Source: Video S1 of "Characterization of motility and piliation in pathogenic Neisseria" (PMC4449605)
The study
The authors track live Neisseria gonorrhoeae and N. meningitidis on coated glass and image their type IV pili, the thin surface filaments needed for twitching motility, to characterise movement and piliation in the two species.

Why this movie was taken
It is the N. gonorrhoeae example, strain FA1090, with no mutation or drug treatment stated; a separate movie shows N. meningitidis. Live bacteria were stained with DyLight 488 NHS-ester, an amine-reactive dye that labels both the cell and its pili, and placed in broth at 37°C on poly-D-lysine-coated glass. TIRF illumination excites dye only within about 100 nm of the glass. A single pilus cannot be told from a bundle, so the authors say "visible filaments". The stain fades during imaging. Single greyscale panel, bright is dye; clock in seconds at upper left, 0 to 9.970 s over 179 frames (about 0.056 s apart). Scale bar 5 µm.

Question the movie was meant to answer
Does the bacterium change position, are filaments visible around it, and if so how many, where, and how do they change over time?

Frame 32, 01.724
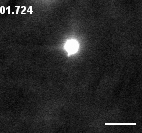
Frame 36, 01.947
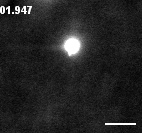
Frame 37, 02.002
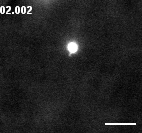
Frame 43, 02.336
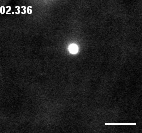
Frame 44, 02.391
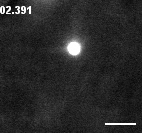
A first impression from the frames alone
Travel seems to alternate with height: the cell runs when its footprint is small and stalls when it is large. Seen: the cell is almost stationary with a wide disc at about 1.4-1.95 s, 3.4-5.34 s and 7.3-9.97 s (roughly 2.3-2.6 µm). It travels after each abrupt shrinkage, at 2.00-3.28 s and 5.40-6.8 s, and the disc widens again as the run ends. That makes two full stall, lift, run, settle cycles, with the lifts about 3.4 s apart. Established: TIRF brightness falls steeply with height, so a saturated disc shrinks when the cell rises or tilts. Inference: the load that holds the body down may act as a brake, with pili pulling the cell along only while it is partly free. Twitching would then be gated by height as well as by an in-plane tug-of-war. The earlier notes treat lifts and runs separately and do not make this link. Weak points: there are only two cycles in one cell, the disc is already about 2.2 µm early in the 2.39-3.28 s run, and lopsided dimming can shift the apparent centre.

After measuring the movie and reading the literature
One twitching gonococcus was faster when dimmer
In one filmed gonococcus, sideways movement was usually faster when the cell looked slightly raised off the glass, but the one other cell available (a meningococcus) ran while at its brightest and was slow while at its dimmest, so height was not shown to switch movement on and off.

The proposed brake needs a height signal, force or detachment data, many gonococci and mutants; none is available here, and the tests that could be run mostly went against it.

Twitching bacteria throw out thin filaments, attach them to the glass and haul themselves along. In TIRF a cell glows more brightly the closer it sits to the glass, so brightness is a rough guide to height. The first reader proposed that this gonococcus moves only when partly lifted.

The association is real in this one cell. Disc diameter and speed are anticorrelated (-0.74 to -0.83; -0.63 without abrupt disc changes). All 5 runs have a mean disc below the median, some only just, and 4 of 5 stalls above. Halo light falls 3.6-fold and 4.5-fold at the two drops. The second cycle is convincing: stillness, a one-frame loss of brightness, then more than a micrometre of travel.

The alternation as described is less secure. Only 1 of 4 testable runs starts with a shrinking disc. In the first cycle the cell was not still beforehand, shifted sideways while dimmest, and made most of its run after the disc regrew. Early on, speed falls from 1.27 to 0.19 µm/s at the same disc size. Part of the centre jumps is lopsided dimming. About twelve effective samples remain.

Video S2 offers one more cell, of another species. It runs at about 1.05 µm/s at its brightest, stops when slightly dimmer, and is slow near its dimmest. Overall the relation is weak (-0.29, shift p 0.15) and absent in the second half, although 6 of 8 runs are below median brightness.

The simplest account is that a change in attached pili alters both speed and height. Before one of the two drops a filament disappears and another appears in a new direction, about 0.4 s ahead; before the other no loss is seen. Cause is therefore inference, at about even odds, and chance in a single cell is the main rival.

The paper already plots this cell's speed along its track and speed against filament number; nothing I read links speed to brightness. The nearest known work, simulations of rod-shaped Pseudomonas, already suggests lower friction for cells with less body contact. What remains new is a brightness-speed association in one coccus. Unsaturated imaging of many gonococci with an independent height signal would settle it.

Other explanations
1. Height-gated brake as proposed. For: graded relation in 1 cell (rho -0.63), 5 of 5 runs below median disc. Against: 1 of 4 testable runs starts with shrinkage; same disc, 1.27 versus 0.19 µm/s; Video S2 runs at its brightest and is slow at its dimmest. A partial drag effect is not excluded. About 0.10.
2. Chance alignment of a few episodes in one cell. For: about 12 effective samples, 2 drops, Video S2 shift p 0.15. Against: no surrogate matched it in this cell. About 0.25.
3. Lopsided saturation shifting the apparent centre. For: edges move unequally. Against: displacement of 0.96 by 0.81 µm over 98-123, and correlation persists without steps. As main cause about 0.05.
4. Focus or lamp change. For: no fixed bead. Against: background does not follow D, and a separate filament tip stays bright through 97->98 (39.5, 39.4). About 0.03.
The remaining 0.07 is for causes not listed.

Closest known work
Nearest: PMC11125545 (opened by passages). Simulations of P. aeruginosa: tilted 'walking' cells fit faster pilus retraction than crawling cells, which the authors suggest may reflect less surface friction; pilus pulling has a vertical component. Same: less body contact, less drag. Differs: rods, states that rarely interchange. Left as new: a sub-second brightness-speed association in 1 coccus, cause untested.
PMC6992375 (opened by passages): gliding Myxococcus changes height by about 90 nm, tentatively by pilus recoil; TIRF with interference reflection proposed. Differs: gliding rod; no speed-height plot in the passages read.
PMC5385500 (opened by passages): model of fast jumps on pilus release after a high-tension stall; no friction or height.
PMC6581867 (opened by passages): Tad pili repeatedly stand Caulobacter up during walking steps.
PMC4263163 (opened, only reference-list passages returned): slingshot on soft surfaces.
PMC11178785 (opened by passages): archaeal twitching, no height-speed test in them.
PMC4449605: source.
Gonococcal 2D tug-of-war work was not returned by two searches; memory only.

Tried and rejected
Lamp flicker and repeated frames: rejected. The 43->44 disc increase coincides with a background rise of 10 grey levels; such rises recur without disc changes. Pure centring error: partly true at the jumps, not the whole cause. First Video S2 tracker stuck because its window was smaller than the bright disc; its rho of -0.77 before frame 97 is discarded, and the wider tracker checked on overlays is used. A 3.4 s rhythm: one interval only. Release visible at every drop: 1 of 2, so its likelihood was lowered from 0.65 to 0.5.

